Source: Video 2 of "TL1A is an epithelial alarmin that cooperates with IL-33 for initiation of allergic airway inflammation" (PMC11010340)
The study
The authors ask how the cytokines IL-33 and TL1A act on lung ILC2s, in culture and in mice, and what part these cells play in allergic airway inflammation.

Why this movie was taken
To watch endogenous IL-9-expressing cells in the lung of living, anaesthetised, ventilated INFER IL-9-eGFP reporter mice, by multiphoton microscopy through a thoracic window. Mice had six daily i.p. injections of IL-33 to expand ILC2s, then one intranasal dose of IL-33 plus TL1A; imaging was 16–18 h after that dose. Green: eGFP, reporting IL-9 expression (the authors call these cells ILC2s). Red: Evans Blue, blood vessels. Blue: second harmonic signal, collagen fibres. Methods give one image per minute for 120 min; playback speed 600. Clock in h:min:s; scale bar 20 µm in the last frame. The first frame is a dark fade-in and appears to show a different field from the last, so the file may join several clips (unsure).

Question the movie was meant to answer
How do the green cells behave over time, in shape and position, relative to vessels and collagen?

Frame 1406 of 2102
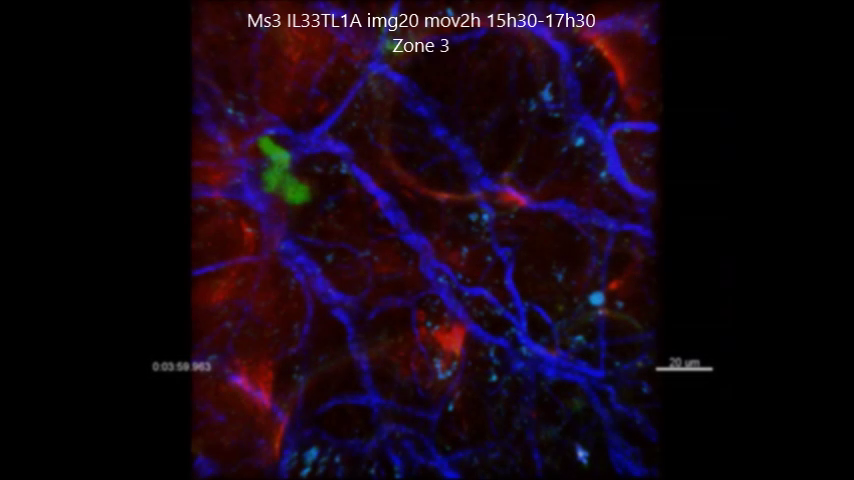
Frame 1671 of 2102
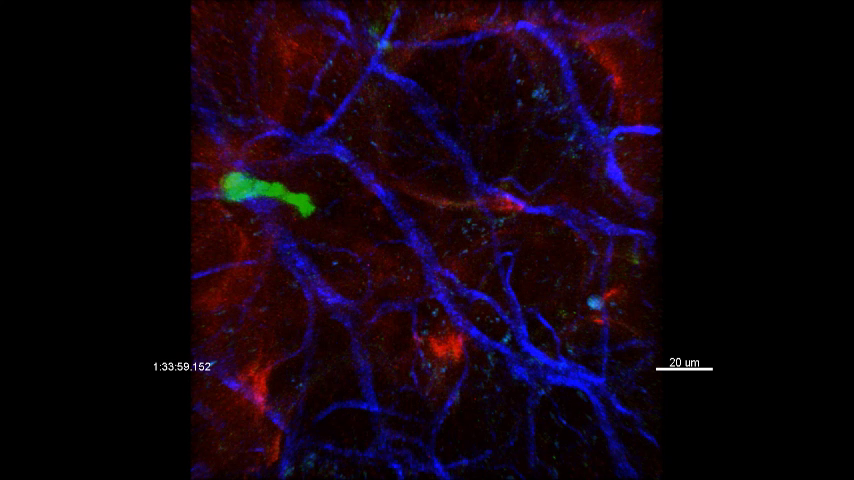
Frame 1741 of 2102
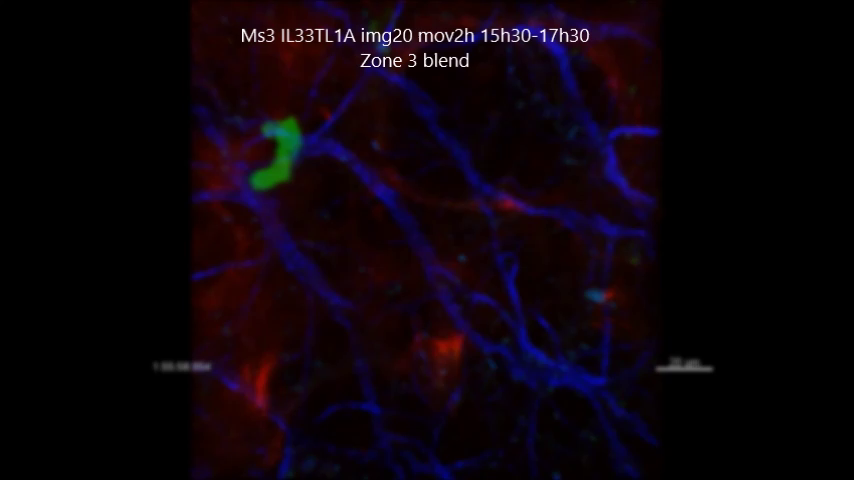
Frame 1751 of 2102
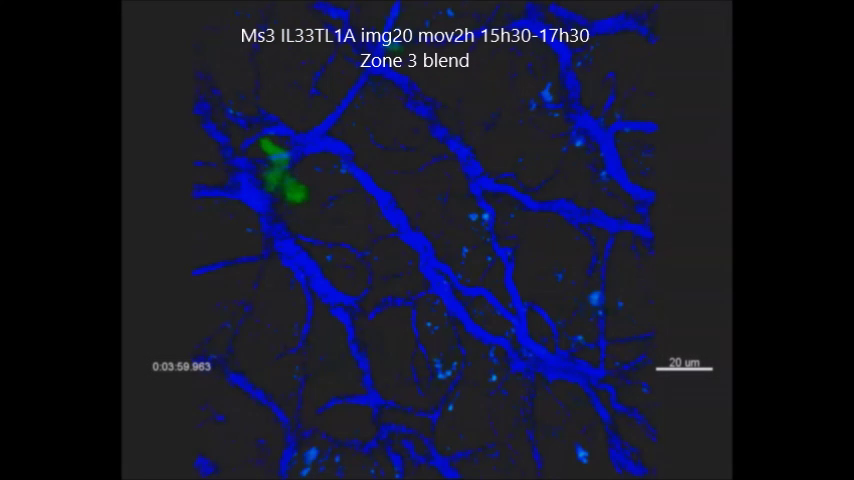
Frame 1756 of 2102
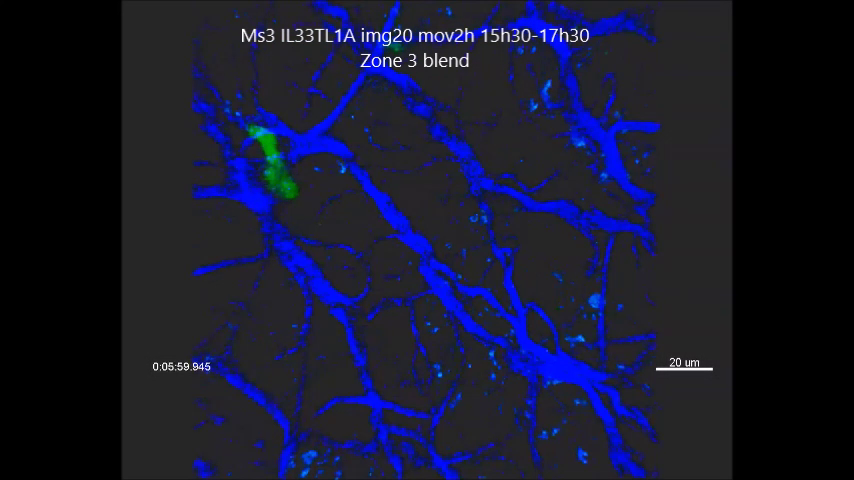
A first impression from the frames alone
A motile cell is confined to one crook for two hours by repeated reversals of front and rear. Seen: the cell moves onto the arch, drops into the open gap, gathers on the lower bundle, swings between them, sends an arm back into the gap, and at 1:59 is still in the same crook. Inference: because it can move at about 2 µm/min, immobility does not explain the small net travel. Confinement by a local cue, a physical pocket or adhesion to two fibres could explain it. Lymphocytes near antigen-presenting or stromal cells are known to show confined motion, but no partner is labelled here.

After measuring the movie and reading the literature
A busy lung immune cell stays put
In a living mouse lung, one of six tracked IL-9-reporter cells kept crawling for nearly two hours, covering about 240 µm of path, yet turned back every several minutes and stayed within a patch less than two cell-widths across.

A lymphocyte that stays in one place may be stuck, or may be moving without getting anywhere. One of six reporter cells in this movie, the Zone 3 cell, does the second. Two tests it needs could not be run: tracking in depth, since only a projection exists, and a second recording of endogenous cells.

After registering on collagen (drift at most 1.5 µm), the cell's centre travelled about 240 µm in 105 minutes yet finished 10 µm from its start. It kept within 18 x 27 µm, for a body about 16 µm across. Mean squared displacement stops growing after about ten minutes.

Is that more than chance? Walks built from the cell's own steps, keeping short-term persistence, were as compact in 0.3-1.6% of cases; a fitted persistent walk in 0.2%. Both renderings, five segmentation settings and a body-core position agree. Simulated free walks never triggered the test in 150 runs. Against this, dropping persistence gives p = 0.06, the first half alone is not significant, most 36-minute windows are not significant, and the cell was picked from six. None of the other five passes, but the test finds only about half of simulated confined walks, so that absence is weak.

The first reader's 'repeated reversals' hold at the right time scale. Over 6.7-minute steps, 60% of its turns exceed 120°, against 30-37% in the others. Minute to minute it turns gently (9%), so these are rounded turn-backs; my earlier claim that it does not reverse was wrong. No marker shows front and rear. It is not a fixed body waving arms: no pixel is covered more than 61% of the time. 'In the crook' is loose, because it straddles the arch at times. The two Zone 3 clips are one recording.

What is seen is in-plane confinement of an active cell. What causes it, a pocket, adhesion to two fibres, a chemokine or a partner, is untested. In Video 4, 1 of 10 transferred cells is confined, but as a stationary body probing fibres.

The paper describes migration along collagen and an amoeboid mode, with stills of Zone 1 and no track statistics that I found; its supplements are blots. Back-and-forth confinement for tens of minutes to hours is established for T cells in inflamed lung, by a similar test (Mrass 2017). The key lung ILC2 paper could not be opened. This is a new case of a known kind: a real-looking single example.

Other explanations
1. Unconfined persistent random walk. For: the other five cells fit it; p 0.06 without persistence; short windows weak. Against: persistent nulls p 0.002-0.016, 0 of 150 false positives in simulation, MSD plateau. 0.15-0.2.
2. Anchored cell changing shape. For: range under two cell widths; the Video 4 red cell does this. Against: lowest occupancy of six, body-core track as mobile (path 310-331 µm), outlines mostly new after 7 min. 0.1.
3. Movement in depth hidden by projection. Cannot be excluded: an in-plane plateau shows only an in-plane bound. 0.1.
4. Drift, splice, repeated frames. Against: drift no more than 1.5 µm, kept frames all differ, clock continuous. Under 0.02.
5. Selection: the zones look like crops of one recording, and cells that stay are easier to show (inference from the shared title). It cannot make the plateau but makes the example unrepresentative.
6. Wall, two-fibre adhesion or chemical cue: not separable. Crossing the arch argues mildly against that bundle being a hard wall.

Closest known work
PMC5647329 (Mrass 2017, opened), nearest: CD8 T cells in LPS-inflamed mouse lung move back and forth for tens of minutes, switch between confined and straight migration, and stay confined for tens of minutes up to hours, judged against step-randomised tracks, in explants and live lung. Same: motile lymphocyte, inflamed lung, back-and-forth, confinement below randomised tracks. Differs: T cells and hundreds of tracks. Left as new: only that one IL-9-reporter cell (an ILC2 according to the authors) does this.
PMC10672806 (opened): lung T cells show more confinement and a turning peak near 160°; similar to F at 5-8 min steps, not at 1.3 min.
PMC9477741 (opened): resting gut ILC3s are slow, arrested and confined, and patrol in inflammation; different subset and organ.
PMC8415880 (opened): ILC2 speed and straightness in Peyer's patch, node and bowel; cites about 3 µm/min in lung explants.
PMC9099002 (opened): review; IL-33-treated lung ILC2s move amoeboid-like around vessels and airways, CCR8-dependent.
Puttur 2019 (PMC6744282) could not be opened and may already show such tracks.

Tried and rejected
My first reading, 'gentle loops, not reversals', came from 1.3-min steps and is withdrawn: at 5-8 min steps F turns back more than any other cell. One-way orbiting: rejected, net area about 0 (p 0.998). Single-point anchoring: not favoured. Drift and repeated frames: rejected. Confinement as a general property of these cells: not supported, 0 of 5 others, with limited power. Clean replicate in Video 4: not found; automatic tracks there may break or merge where cells touch.

